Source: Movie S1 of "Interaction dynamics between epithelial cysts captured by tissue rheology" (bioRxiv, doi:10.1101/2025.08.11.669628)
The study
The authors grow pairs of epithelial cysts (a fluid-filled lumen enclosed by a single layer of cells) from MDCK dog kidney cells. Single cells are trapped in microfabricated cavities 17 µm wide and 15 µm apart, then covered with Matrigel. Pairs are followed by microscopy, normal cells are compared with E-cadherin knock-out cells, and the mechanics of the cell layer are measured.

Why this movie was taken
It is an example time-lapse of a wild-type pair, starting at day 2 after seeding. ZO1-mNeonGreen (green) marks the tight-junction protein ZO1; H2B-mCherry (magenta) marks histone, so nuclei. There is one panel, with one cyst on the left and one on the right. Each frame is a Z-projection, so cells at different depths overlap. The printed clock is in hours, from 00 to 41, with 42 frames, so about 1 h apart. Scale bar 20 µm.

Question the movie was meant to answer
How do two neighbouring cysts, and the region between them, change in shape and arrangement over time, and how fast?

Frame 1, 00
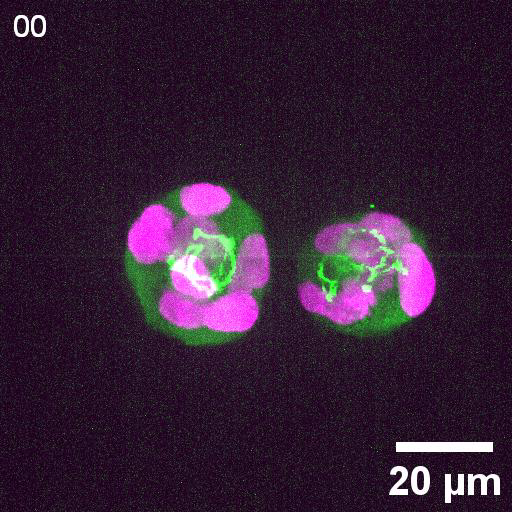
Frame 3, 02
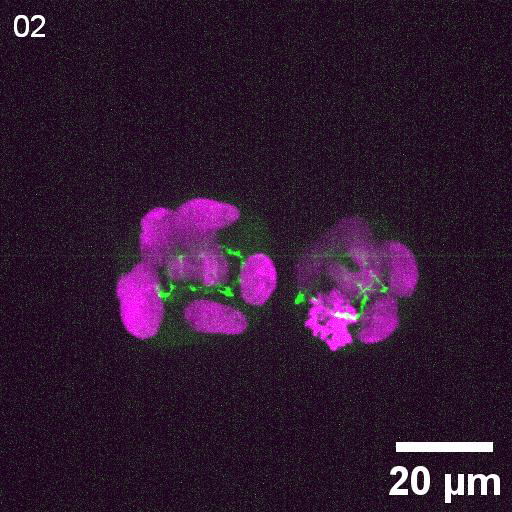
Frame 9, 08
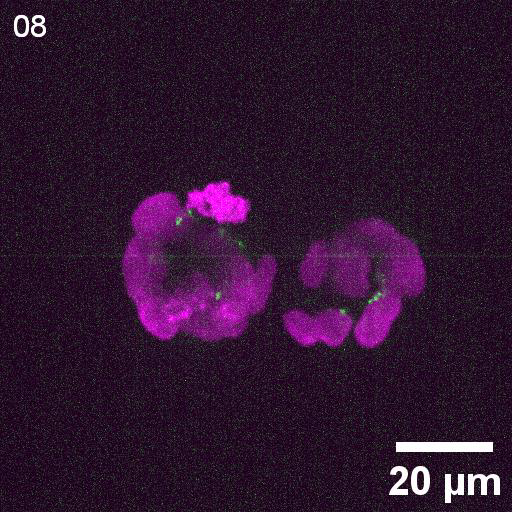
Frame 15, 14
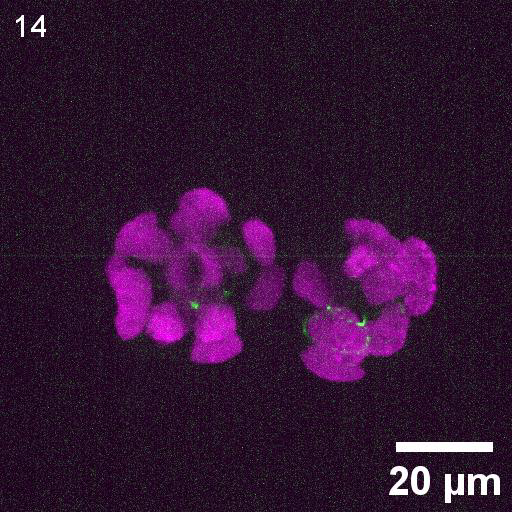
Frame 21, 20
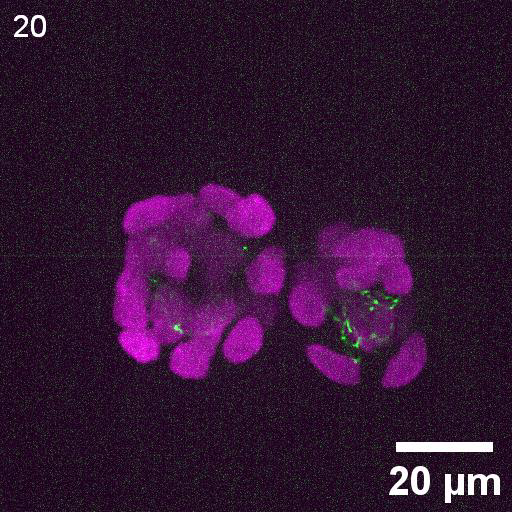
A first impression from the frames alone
The smaller cyst expands almost only toward one side across the pair axis, so the pair axis tilts. Seen: by eye, one margin of the smaller cyst across the pair axis stays within about 1-2 µm of its starting position, while the opposite margin moves outward by roughly 18-19 µm. The larger cyst is less lopsided, moving about 5-6 µm on one side and 10 µm on the other, in the same sense. The smaller cyst's centre therefore shifts sideways relative to its neighbour by about 6 µm, fairly steadily, and the line joining the centres tilts from about 3 to about 12 degrees. The notes treat growth along the front as symmetric. The advancing side is also where the ZO1 baskets lie. Inference: lumen-side expansion, softer matrix on one side, confinement by the microcavity, or one cyst rolling or sliding along the other. Common stage drift cannot explain the relative shift, although dim nuclei on the static side could hide some growth.

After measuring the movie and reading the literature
Smaller cyst grows lopsidedly, slightly tilting the pair
In one filmed pair of neighbouring kidney-cell cysts, the smaller cyst spread about three times further on one side than the other over 41 hours, so its centre slipped about 3 µm sideways relative to its neighbour and the pair tilted by about 4 degrees, roughly half the tilt first claimed and not distinguishable from slow random drift.

Two MDCK cysts grow in neighbouring cavities until they touch. The first reader saw the smaller one grow almost only to one side, tilting the pair. Three tests that a directed turn needs cannot be run: fixed cavity landmarks, 3D outlines and other wild-type pairs filmed from day 2. A fourth went against it: random walks with modest wander often give an equal slope (6-18% of simulations at 0.1-0.2 µm2/h).

What is seen, in 1 pair of 1, is a real but smaller lopsidedness. Averaging ten early and ten late frames, the smaller cyst's lower margin moved out 12.2±0.7 µm and its upper margin 4.3±0.6 µm; the larger cyst moved 7.4 and 5.5 µm. The centres' sideways offset grew by 3.1 µm (95% 2.3-3.9) and the tilt by 3.7 degrees (2.3-5.2). A very low threshold leaves the result unchanged, and stage drift cannot move one cyst relative to the other.

The larger figures of the first reader rest on frame 1 and single endpoints. At an equal relative threshold, the green cell body lengthens downward by 4.3 µm in the first hour, then partly retracts. Nor is the shift steady: it is slow until about clock 20, and the trend within the second half alone is not significant.

The cause is untested. Lumen-side pushing is weakened: ZO1 sits below centre from the start without a growing offset, and the larger cyst later has a similar offset with little lopsided growth. Dimmer upper nuclei leave room for growth in depth hidden by the projection. I favour ordinary growth of cysts whose centres are loosely held: centre distance starts near the 32 µm cavity pitch and rises to 38.7 µm. What holds them, and why this side, is inference or chance.

Neither of 2 other movies opened repeats it: the coalesced pair in S2 shows no steady turn and in S6 the cells mix.

The preprint text I read does not mention tilt, but Fig. 1B shows 2 of 3 wild-type pairs level at day 2 and tilted at day 4 by eye; Figs 1E, 2D and S3A show other senses. Its model lets centres be anchored or free only along the pair axis, and Fig. 4 keeps that symmetric geometry. Rotation of fusing doublets has been extracted in solid spheroids (PMC9461702). This is an unmeasured detail of ordinary behaviour, with numbers from one pair, and of low interest without many pairs in 3D.

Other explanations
1. Depth/projection: the smaller cyst leans in z and part of its upper growth is out of view. For: upper nuclei dimmer than lower throughout (57-65 against 77-97 units), slightly less sharp in mid-movie; smaller difference in the larger cyst. Against: the lowest threshold recovers no hidden upper growth, though nuclei outside the imaged depth cannot be recovered. 20%.
2. Outline wobble and uneven nuclear sampling in a cyst with few cells. For: first-hour jump and partial retraction, 2-3 degrees of early scatter. Against as the full account: block intervals exclude zero change. 15%.
3. Rolling or sliding along the neighbour as contact forms. For: offset grows mostly after clock 20. Against: no cell tracks; 1 h interval and projection do not allow them. 10%.
4. Lumen pushing toward its own side. For: ZO1 lies below centre in the smaller cyst (0.18-0.26 of half-height). Against: that offset is there from clock 1-5 and does not grow, and the larger cyst has similar values (0.14-0.26) after clock 14 with little lopsided growth; ZO1 may itself be brighter on the side in focus. 5%.
5. Common stage drift: excluded for the relative shift, as both cysts are in each image; it could add to the roughly 1 µm shared shift.

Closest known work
Nearest: the source preprint 10.1101/2025.08.11.669628 (opened, not every page): same assay, tilted pairs visible in Fig. 1B, anchoring modelled along the axis. PMC9461702 (opened in part): extracts rotation of fusing doublets of solid chondrogenic spheroids and reports limited angular rotation; similar quantity, but solid tissue without lumens, and 5 min windows. PMC12238380 (opened in part): MDCK cysts in microcavities, lumen number and fusion; nothing on pair tilt in the passages seen; it cites Lu et al. Nat. Phys. 2024 on MDCK cell-doublet rotation (not opened). Six searches surfaced nothing closer in titles or openings. What is left as new: numbers for the sideways offset and margin asymmetry in one pair.

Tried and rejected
Distance-transform split of the cysts: seeds failed or the seam moved in several frames, replaced by a darkest-seam split with hulls. Green body outlines: usable only in the first frames because the diffuse green fades. Fixed landmarks: the horizontal line and vertical stripes stay with the image frame, not the sample; no cavity edge or bead visible. S6 as control: rejected for cell mixing. A handed turn shared by all pairs: rejected, since figures show both senses. Directed drift: not established against a random-walk null.

